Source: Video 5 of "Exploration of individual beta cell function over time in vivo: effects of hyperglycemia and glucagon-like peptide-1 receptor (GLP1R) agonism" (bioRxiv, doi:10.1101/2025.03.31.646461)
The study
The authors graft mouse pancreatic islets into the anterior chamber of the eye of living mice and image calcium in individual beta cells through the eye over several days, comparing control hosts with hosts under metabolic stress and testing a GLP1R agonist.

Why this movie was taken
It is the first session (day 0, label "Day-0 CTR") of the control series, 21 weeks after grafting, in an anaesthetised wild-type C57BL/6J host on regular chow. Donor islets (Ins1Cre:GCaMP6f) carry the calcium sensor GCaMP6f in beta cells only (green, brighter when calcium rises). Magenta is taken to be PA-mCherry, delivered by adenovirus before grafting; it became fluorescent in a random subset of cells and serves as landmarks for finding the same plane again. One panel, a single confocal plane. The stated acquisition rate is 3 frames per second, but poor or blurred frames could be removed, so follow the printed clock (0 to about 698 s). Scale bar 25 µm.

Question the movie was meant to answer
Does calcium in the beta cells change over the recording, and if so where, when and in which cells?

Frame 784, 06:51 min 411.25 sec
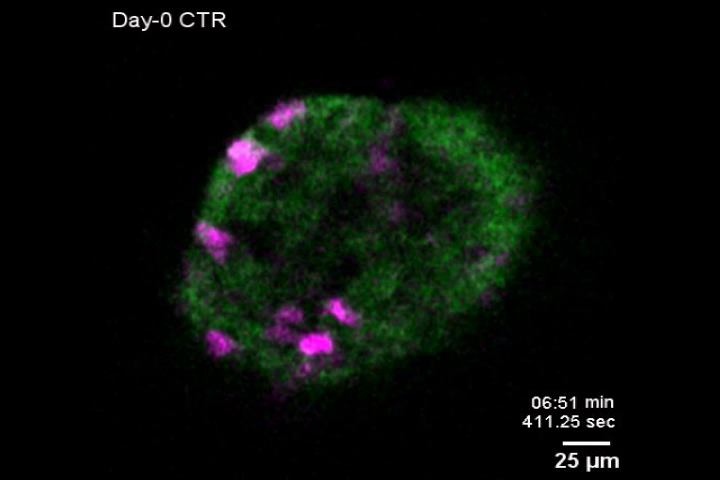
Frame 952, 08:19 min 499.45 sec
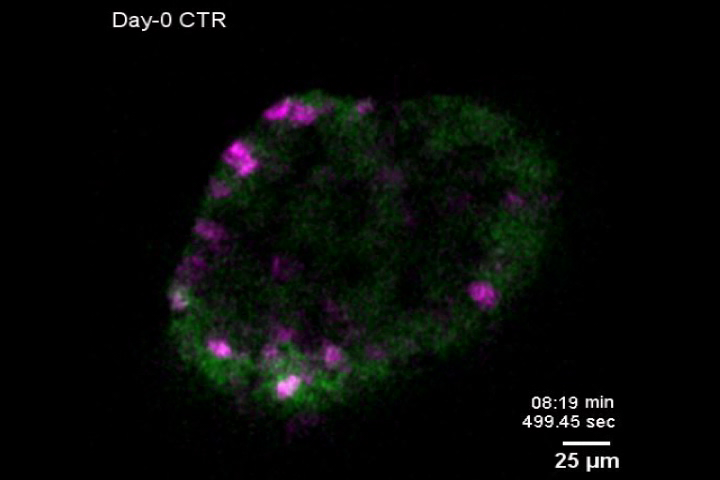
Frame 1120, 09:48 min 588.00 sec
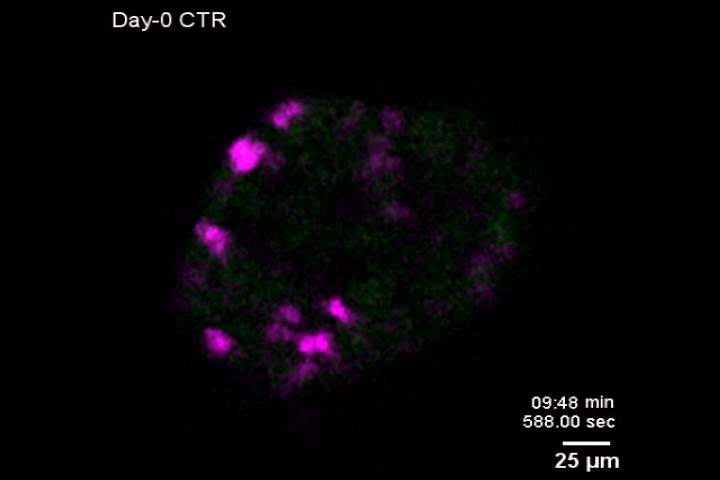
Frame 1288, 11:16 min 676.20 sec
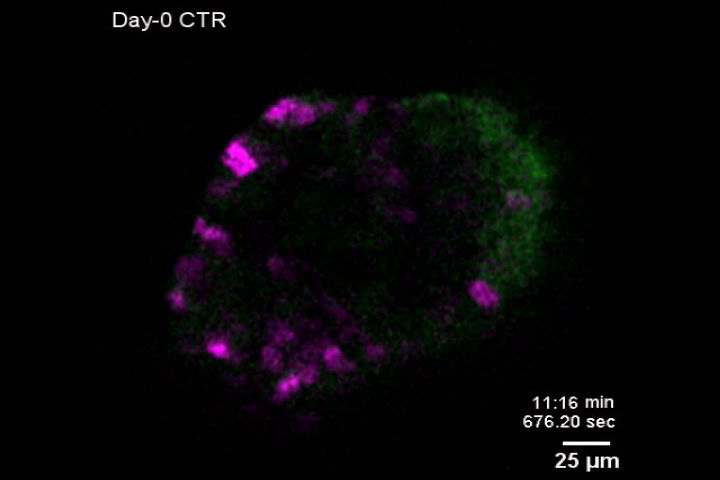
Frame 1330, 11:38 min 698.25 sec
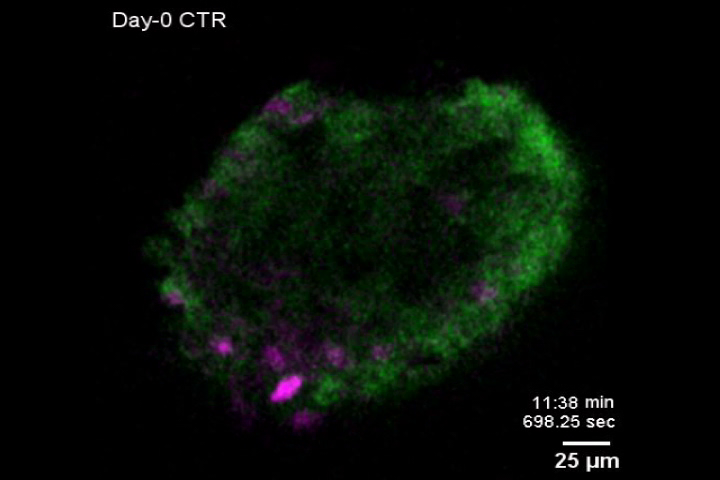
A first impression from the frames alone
A far-rim calcium event lasts several seconds but fails to recruit the rest of the islet. Seen (per the notes): GCaMP6f rises along the far rim at about 646 s, stays up for 6 to 8 s and returns to rest by about 655 s, while the upper left, core and lower islet stay low. Every earlier far-rim start spread across the islet. Established: partial events are known in eye-grafted islets. Inference: the same region both drove full waves and failed to, in one recording, so the limit is probably the followers' excitability, the strength of the source, or a change in effective coupling. The failure shows that far-rim cells can fire without help from the rest of the islet.

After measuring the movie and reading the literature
Islet edge fires alone before a full wave
In one recording of a transplanted islet in a mouse on normal chow, beta cells along one edge raised their calcium for about ten seconds without the rest of the imaged section joining in; about 17 seconds later the same edge fired again, stayed almost alone for about 14 seconds, and only then did calcium rise across the islet.

Not testable here: depth, voltage, coupling and cause. What follows is one islet, with one failed and one delayed start in 1 of 4 control sessions.

A calcium wave that starts at one edge of an islet normally sweeps across it. The first reader noticed a start that did not, and it is real. Calcium along the upper and middle far rim rises at frame 1228 (about 644.7 s), holds until about 651 s and is gone by about 656 s. Against quiet frames from the same depth, the upper rim rises 18.5 grey levels (quiet SD 0.96), while core, bottom, left, lower left, upper left and top middle show no rise; inner top-right creeps up by 3.7. About 10-12% of the section is active. Landmarks match (0.94-0.97), both breathing depths agree, and the same plane shows the other regions at 695-698 s, so focus is not hiding them.

The first reader missed what follows. From 673 s the same footprint fires again, stays nearly alone for about 14 s, dips at 681 s, climbs, and at 688.8 s other regions join. The rim leads by 15.8 s, against 0-1.6 s in the nine other day-0 waves, three of which had no rim lead at all.

Why did it fail? The simplest answer is a weak source: its peak, 14, lies below the 21-38 seen in 6 of 6 prompt rim-first waves when another region first rose. The second episode stayed confined up to 32, overlapping 3 of those 6, which hints that follower readiness or coupling also matters. Only the 400 s wave contrasts clearly, and it may have had a second origin, so this is a hint. Resting fluorescence does not separate the cases. One section cannot show that the rim acted without cells above or below, so 'no help from the rest of the islet' is unproven.

Three later control sessions, labelled as the same islet, contain 62 full waves and no comparable standalone event, apart from weak flickers in one decaying wave. The HFHS host shows frequent incomplete events.

The paper plots the event as a small blip in Fig. 2D without comment and describes abortive waves only in stressed hosts. Partial waves in eye-grafted islets are defined in PMC8397709, and confined waves before global ones are known from slices (PMC6624746). This is a sound new case of a known kind. What is left as new is the sequence of failed, delayed and full activation at one edge within a single recording.

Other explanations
1. Plane shift hides the rest: about 3%. Against: landmark match 0.94-0.97, both breathing depths confined, the same plane later shows the other regions.
2. Edge of a larger event mostly above or below the section: about 20%. For: single section, depth-dependent creep at top right at 651 s. Against: two depths agree. Not testable without 3D.
3. Noise, bleed-through or display artefact: about 2%. Rise well over 10 quiet SD in the upper and middle rim, most-magenta pixels masked.
Within the 75%:
4. Weak source. For: failed peak below 6 of 6 prompt rim-first waves. Against: 674-687 s stayed confined at values overlapping 3 of the 6.
5. Reduced follower excitability or coupling after the long plateau and silence. For: that overlap. Against: most waves spread only at 31 or more, one clear contrast only (400 s), possibly multi-origin. 4 and 5 are not separable here; 4 needs fewer assumptions.

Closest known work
PMC8397709 (nearest; passages read): Ins1Cre:GCaMP6f islets in the mouse eye. Defines 'partial waves' as having a defined origin and spreading across a few cells but not the full imaged width, and shows an islet going from partial to full waves over weeks. Same: the phenomenon. Left as new: a partial event, a delayed wave and full waves involving one edge within one 12-minute recording.
PMC6624746 (passages read): slices; in the activation phase at lower glucose, many waves confined to small sub-regions, with progressive recruitment before global waves. Same: sequence. Differs: in vitro, after a glucose step.
PMC5743929 (passages read): power-law wave sizes in activation, excess of large waves in plateau.
PMC11820133 (passages read): peripheral wave origins and shifting wave axis in 3D; no failed waves in the passages returned.
PMC11343800 (opened, no match for words sought).

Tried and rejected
Raw traces alternated with breathing, so I used landmark-matched baselines. Automated 'rim-only' detection also flagged decaying tails and one-frame wave fronts; not counted, including the 26.8 s 'lead' on day 7. Resting calcium before 398 s and 645 s: no useful difference. A spreading threshold in source amplitude: not rejected for 645-655 s (14 against 21-38) and only weakly challenged by 673-687 s. My first draft leaned harder on follower readiness than a check allows, and I have narrowed it. The HFHS movie was examined with simple region traces only, because its red channel resembles green. Videos 9-13, 15 and the 3D movies were not opened; a second control animal and a 3D check are the main missing tests.

